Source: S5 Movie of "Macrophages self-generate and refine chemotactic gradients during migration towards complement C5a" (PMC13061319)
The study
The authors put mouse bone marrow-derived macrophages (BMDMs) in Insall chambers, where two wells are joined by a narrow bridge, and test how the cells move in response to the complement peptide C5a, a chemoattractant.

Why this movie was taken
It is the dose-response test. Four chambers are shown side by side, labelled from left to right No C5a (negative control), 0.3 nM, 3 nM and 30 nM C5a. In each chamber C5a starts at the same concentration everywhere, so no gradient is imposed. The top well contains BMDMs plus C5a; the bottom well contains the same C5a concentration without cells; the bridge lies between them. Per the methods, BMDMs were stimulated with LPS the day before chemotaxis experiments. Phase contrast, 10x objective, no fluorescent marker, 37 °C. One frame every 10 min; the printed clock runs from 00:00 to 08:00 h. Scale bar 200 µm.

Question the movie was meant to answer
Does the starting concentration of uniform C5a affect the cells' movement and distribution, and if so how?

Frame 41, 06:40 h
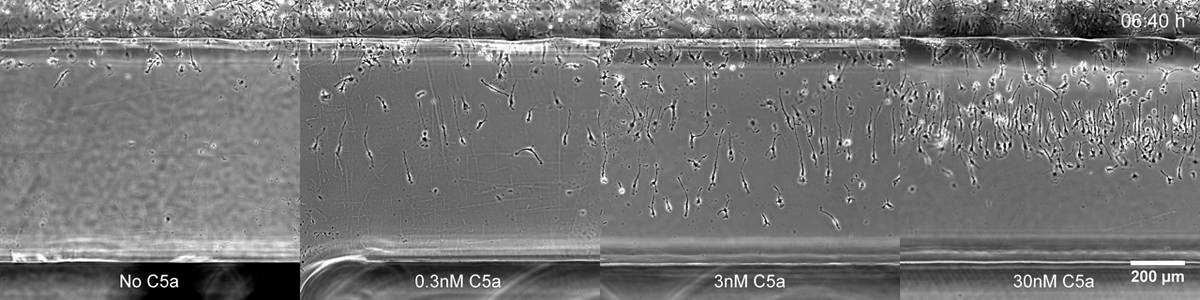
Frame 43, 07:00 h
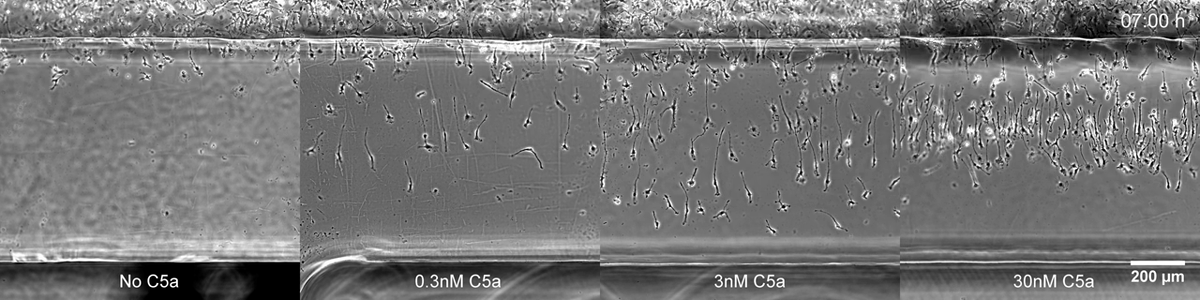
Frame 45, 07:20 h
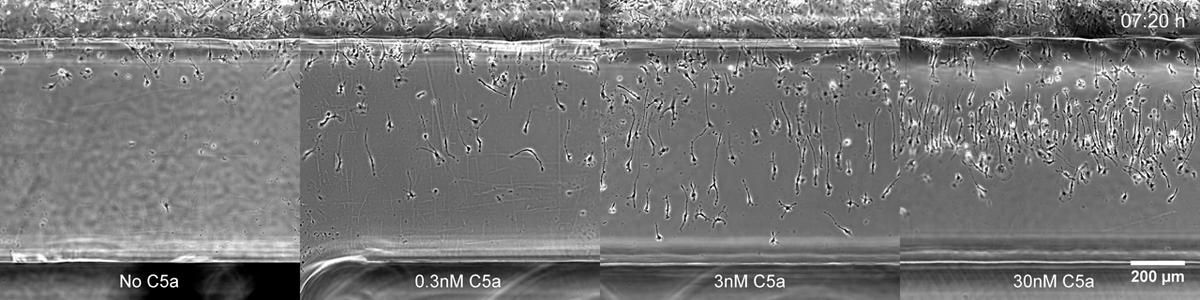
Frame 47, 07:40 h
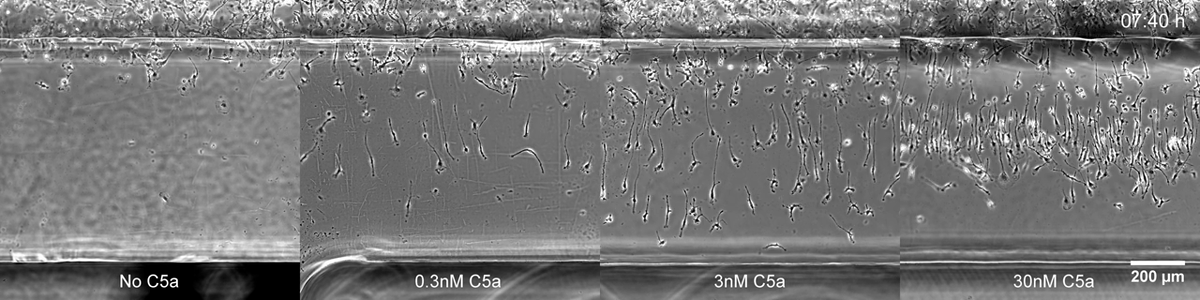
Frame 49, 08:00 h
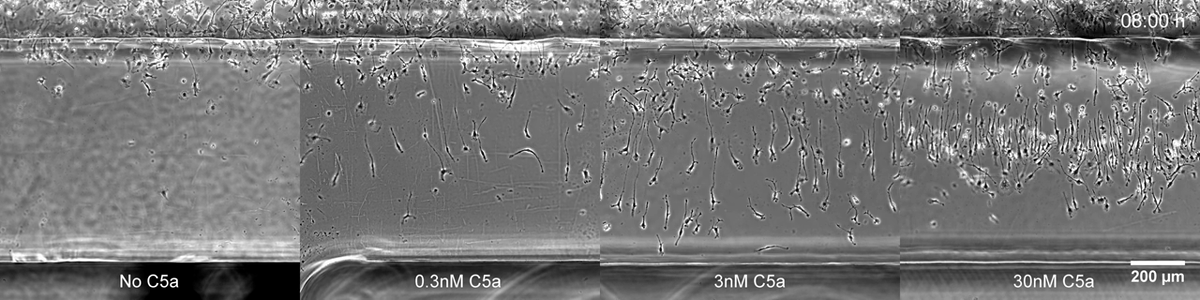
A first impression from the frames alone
Front cells form oblique end-to-end chains that seem to converge on a broad-lamella leader. Seen: from about 07:00 a cell with a very broad lamella and long tail leads the band. By 07:40-08:00 other cells lie diagonally in a row from one side of it, and cells on the other side also slant toward it, giving a V. This is not the straight-outward alignment of the band behind. Inference: a purely depletion-made C5a gradient should push neighbours away from a strong consumer, so convergence would suggest contact following, track following or a relayed attractant. LPS-primed macrophages can in general secrete other chemoattractants. One cluster only, and crossing paths could mimic convergence.

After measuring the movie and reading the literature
Slanted macrophages show no pull toward a leader
Mouse macrophages at the edge of a migrating wave sometimes lie slantwise in a V around a broad, fan-shaped cell, but it is not the foremost cell there, and its 13 tracked neighbours moved toward and away from its side about equally often.

First, what cannot be settled. Whether a secreted signal or contact acts between these cells needs inhibitors and sparse labelling, which the movies lack. Only two broad-lamella cells could be followed, and links in the crowd are imperfect.

Macrophages in uniform C5a deplete it and advance as a band. The first reader saw, late in the 30 nM chamber, slanted rows that seemed to close on a broad-lamella leader, and suggested following or relay.

The still picture is fair. In frames 47-49 a broad cell has an oblique row on its left and one or two inward-slanting cells on its right. About a third of front samples tilt above 30 degrees, against 3-5% in the band behind.

The motion does not fit. Another tracked cell lies ahead of it within 100 um in 8 of 8 frames. Pioneers on the left slanted the same way before its lamella spread. Of 13 neighbours, 5 end nearer and 8 farther; by their own motion 6 go toward its side, 5 away and 2 neither. A looser list is roughly even. A second clear diagonal points away from it.

One result first went against me. Around a second broad cell, 7 of 9 neighbours ended nearer, outside the shifted range. Splitting the motion showed why: that cell drifted toward them, while by their own motion only 2 of 9 went its way and 6 went away.

Across 55 front-most cells at 30 nM, neighbours show no inward drift (0.3 um/h, interval -3.4 to 3.8, against about 79 forward). The 3 nM panel and three other movies also give intervals including zero. The test has modest power: an injected 11 um/h pull was only just detected. Reuse of earlier paths was also not found, but the front-only test could not have seen 30% copying reliably.

My explanation, inferred rather than shown, is chance geometry: persistent cells crossing on a ragged front. Crossing cells appear in 3 of 3 other movies examined for it. The paper reports about 45-degree alignment at 100 nM and suggests a less legible gradient or persistence. Tilt does not prove that link: tilted samples are as common at 10 nM and without C5a in S1.

The nearest known work is the source paper, which already raises secondary attractants; its authors told reviewers they found no LTB4, a negative they call hard to control. Nothing positive is left as new. I claim no attraction detected here, not that macrophages never follow one another.

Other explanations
1. Following the track of an earlier PIONEER cell (about 0.07, lowered after testing). For: one left row overlies the pioneer's earlier line by eye. Against: at the front, lateral velocity does not resemble that of a cell that passed within 4 px 30-80 min earlier (r 0.02, CI -0.16 to 0.19, 251 pairs, 58 cells; whole band r -0.01, CI -0.05 to 0.04, 223 cells). Front test is weak: 30% injected copying gave only r 0.17, inside that CI.
2. Attractant relay or contact attraction to the broad cell (about 0.05). For: B's neighbours end nearer (7 of 9); authors allow secondary attractants. Against: own motion 2 of 9 toward B, 6 of 13 toward A; no mean bias; authors report no LTB4, a negative they call hard to control, and faster chemotaxis with apyrase.
3. Depletion repulsion or fan-out from front lobes (about 0.08). For: 8 of 13 neighbours of A end farther, within null. Against: velocity does not follow the front normal. Late tilt-slope correlation (rho 0.28) is partly circular because the rows define the edge.
4. Two-plane overlay as a contributor, not exclusive (about 0.3). For: halo difference. Untested in depth.

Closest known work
PMC13061319 (opened, source) is nearest: same cells and assay, oblique front cells reported at 100 nM, relay discussed; no neighbour analysis. Left as new: nothing positive, only a small negative tracking result at 30 nM. PMC4794234 (opened, passages): self-generated folate waves in Dictyostelium, directed front and undirected rear without phenotypic diversity; no leader convergence in passages read. PMC3367809 (opened, passages): model of neural crest follow-the-leader chains, needing directional bias and cell contact; not shown here. PMC12264731 (opened, passages): macrophages under agarose confinement; no leader attraction in passages read. PMC7372224 (abstract only): LTB4-driven neutrophil swarming.

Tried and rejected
Frame drift. Tilt against front slope (rho 0.28 late, partly circular; velocity version null). Relative inward speed +0.20 px/frame (SE 0.09): set aside since it includes the chosen leader's own motion; neighbours' own motion 0.01. Net approach to B, 7 of 9: due to B's own drift. Path following: null, weak at front. My first draft said only two farther cells approached A and that nearest neighbours widened on both sides; track counts are mixed and the right nearest neighbour is 8 to 14 px by hand but 7 to 8 px, ending nearly unchanged, on its auto-track 9, so I withdrew it.

